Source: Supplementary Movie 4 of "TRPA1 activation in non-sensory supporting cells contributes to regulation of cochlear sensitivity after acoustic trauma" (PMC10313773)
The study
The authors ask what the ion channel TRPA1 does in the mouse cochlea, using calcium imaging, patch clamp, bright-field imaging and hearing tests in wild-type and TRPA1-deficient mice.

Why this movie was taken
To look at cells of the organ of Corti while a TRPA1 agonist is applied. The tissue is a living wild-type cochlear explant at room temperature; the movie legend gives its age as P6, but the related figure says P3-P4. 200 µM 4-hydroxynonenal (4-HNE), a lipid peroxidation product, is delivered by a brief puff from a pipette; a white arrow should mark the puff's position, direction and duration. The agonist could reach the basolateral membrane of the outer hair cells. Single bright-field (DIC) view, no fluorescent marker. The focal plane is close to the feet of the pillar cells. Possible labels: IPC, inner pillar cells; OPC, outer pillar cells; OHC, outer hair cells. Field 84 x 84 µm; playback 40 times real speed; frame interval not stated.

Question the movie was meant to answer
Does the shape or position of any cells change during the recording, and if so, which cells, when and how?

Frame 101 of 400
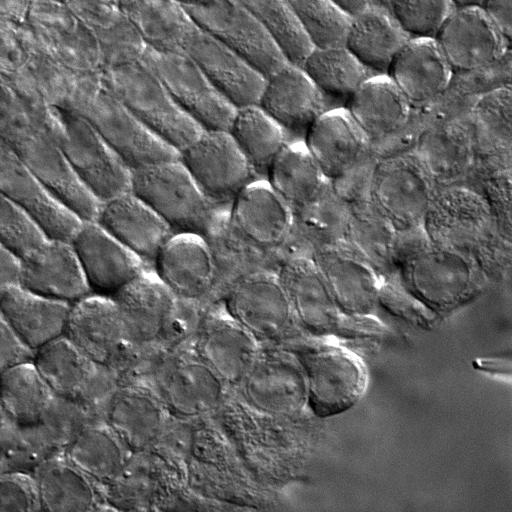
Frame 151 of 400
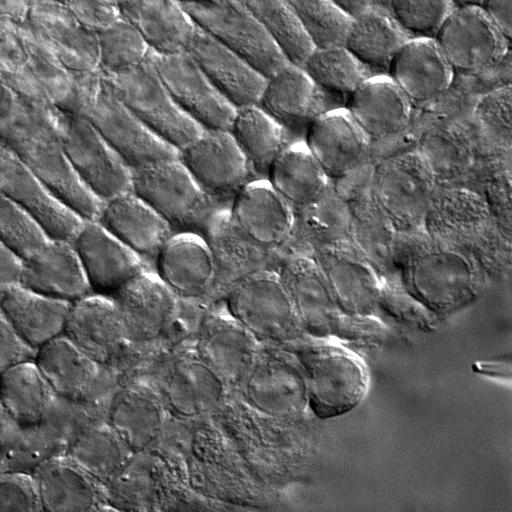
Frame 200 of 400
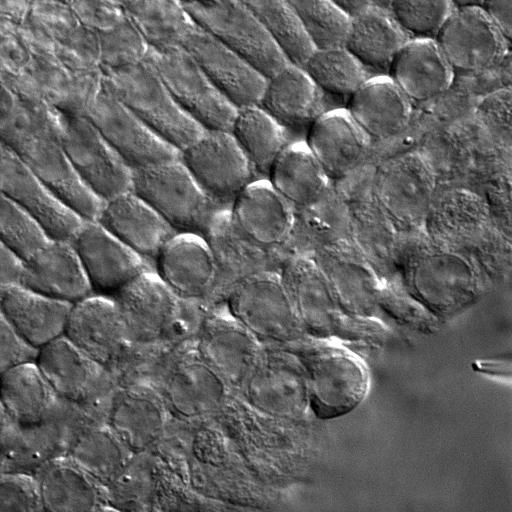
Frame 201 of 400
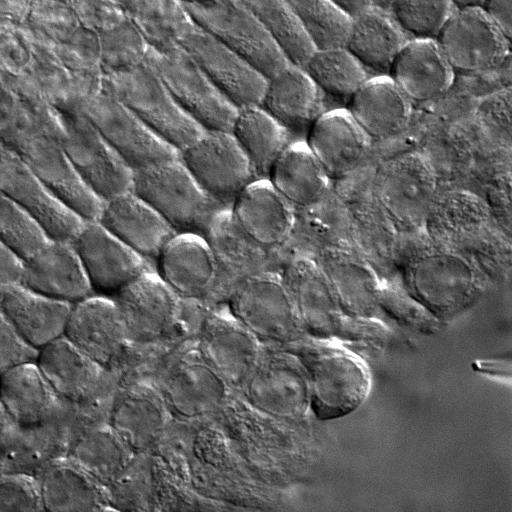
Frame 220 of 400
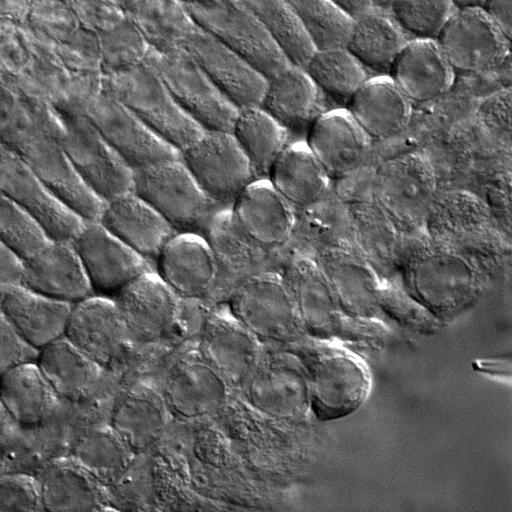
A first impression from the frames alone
Pillar cells make spontaneous contractions with slow recovery before agonist delivery. Seen: a few cells draw in near frame 108, nearly the whole row moves near 136-144, one lateral edge retreats about 0.75 µm, and that cell regains about half by frame 200. Established: ATP-driven calcium signals and TMEM16A cause spontaneous shrinkage of supporting cells in nearby Kölliker's organ. Inference: developing pillar cells may take part in a related spontaneous mechanical rhythm, or may respond to agonist leaking from the pipette or to dissection damage. The background does not mention baseline motility.

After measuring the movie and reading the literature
Pillar cells narrow before the drug arrives
In one event about 80 frames before the drug is puffed on, six of six measured outer pillar cells narrow by about 4% and widen again within about 80 seconds, after movement begins in tissue on the Kölliker's-organ side, and the paper's own graph already shows this dip.

In the young cochlea, cells of Kölliker's organ raise calcium and shrink in spontaneous ATP-driven waves (established). The first reader proposed that outer pillar cells contract spontaneously in a related way. One such event is real before the puff, but the paper already plots it, and its cause cannot be tested here: there is no calcium signal, vehicle pipette, blocker or z-stack for this movie.

Near frame 139, about 80 frames before the arrow, 6 of 6 measured outer pillar cells narrow together by 3.3-5.4%. None of six outer hair cells narrows, and quiet steps in the same pillar cells never fell below -1.5%. The method recovers an artificial 6% shrinkage as 5.5%. A second method, edge matching, sees the lateral side retreat by 0.1-0.4 µm in 4 of 6 cells and misses two. The pipette is stationary. The row is back to baseline by about frame 197, so recovery is nearly complete rather than half, though slow creep may flatter this. The frame-108 event is a small displacement, with only 1 of 6 cells narrowing beyond quiet variation.

At 139 the movement starts on the Kölliker side (frame 138.1) and reaches the outer pillar row at 139.9, about 2.4 s later at the inferred frame time. That resembles calcium waves reported to cross to Deiters' cells in 1.67 s, and uncaged calcium narrows pillar cells. A wave followed by active narrowing is the best explanation (about 50%), with passive pull by the same wave next (25%) and local vertical movement third (12%). Against a general rule, medial-first order appears in only 3 of 6 events; it is absent at 108 and 322 and reversed at 290. Leak is unlikely because the event starts on the far side from the pipette.

Fig. 6f shows this dip: one pillar cell drops about 0.7 µm near 180 s and recovers before an axis break. Frame 139 is at about 184 s, and the break matches the jump at frame 200/201. The text mentions short-lived contractions from spontaneous waves, and in review the authors say the movie shows spontaneous background movements.

One point stays open. The first narrowing after the arrow, at frames 224-226, runs the same way only about 3.5-7 s after the arrow, against a 38 s delay for the main Hensen's-cell calcium rise. It may be another spontaneous wave, or the puff may have triggered it. Later events narrow only 1 to 4 of 6 pillar cells, and one or two hair cells narrow too, so no one-to-one rule follows from this single movie.

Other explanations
Probabilities are exclusive and with the best explanation (50%) sum to 100.
1. Same wave, passive pull or release (25%). For: medial tissue moves first at 139; 5 of 6 OPC centres shift medially 0.10-0.28 µm, OPC1 slightly laterally. Against: two inner pillar cells between narrow only -1.2 and -0.1%, and OPC medial sides hardly move. No force or calcium test possible.
2. Local vertical movement or focus change (12%). For: OPC-region gradient variance rises 79 to 90; medial brightness changes; OPCs also change along the row by -0.3 to -2.2%; edge matching misses 2 of 6 cells. Against: OHC sharpness steady (62 to 64) and no OHC narrows at 139, so a global focus shift is excluded. A local tilt is not, without a z-stack.
3. Leak from the pipette (5%). Against: movement starts on the far side, and Kölliker cells do not respond to the agonist. A tonic effect on event rate is untested: no vehicle pipette.
4. Dissection damage or ATP from the cut edge (5%). The cut edge is near the pipette, not where the 139 event starts. Untested.
5. Other or unknown (3%). Noise, stage drift and the splice do not explain 139 (pipette fixed, splice 60 frames later).

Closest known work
Nearest: PMC10313773 (source, opened). Same event plotted for one cell in Fig. 6f, plus calcium-uncaging of pillar cells. Left as new is only detail: 6 of 6 cells together by strain, and a medial-first delay in one pre-puff event.
PMC6484507 (Ceriani 2019, opened): spontaneous calcium waves cross from the greater ridge to Deiters' cells in 1.67 s. Same direction and similar delay; calcium and currents, no pillar shape measured in the passages read.
PMC7015667 (Babola 2020, opened): spontaneous P2RY1- and calcium-dependent shrinkage of inner supporting cells; Kölliker's organ, not pillar cells.
PMC8871368 (opened): spontaneous DIC volume changes at P7, almost absent in the Tmem16a knockout; pillar cells only a landmark.
PMC10298803 (opened): smaller shrinkage events after Cx26 loss; no outer pillar movement in the passages read.
PMC11695946 (opened): in vivo spontaneous waves; no pillar-cell shape in the passages read.

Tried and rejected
Duplicate frames: none. Stage drift: pipette fixed, tissue creeps slowly. Global focus change: rejected by steady OHCs at 139; local tilt not rejected. Jump at 201: recording gap, not an event. Frame-108 contraction: downgraded, 1 of 6 cells. A regular rhythm locking every wave to a row-wide contraction: rejected by the counts at 290 and 322 (1 and 2 of 6) and by wave order in 3 of 6 events. Flow strain long after the gap is unreliable in OPC3 (+8%) and OHC4, so only short steps are compared. Movie 3 pillar diameters not measured (other focal plane, partly whole-field shifts). Fig. 6f was read by eye; source data not available.

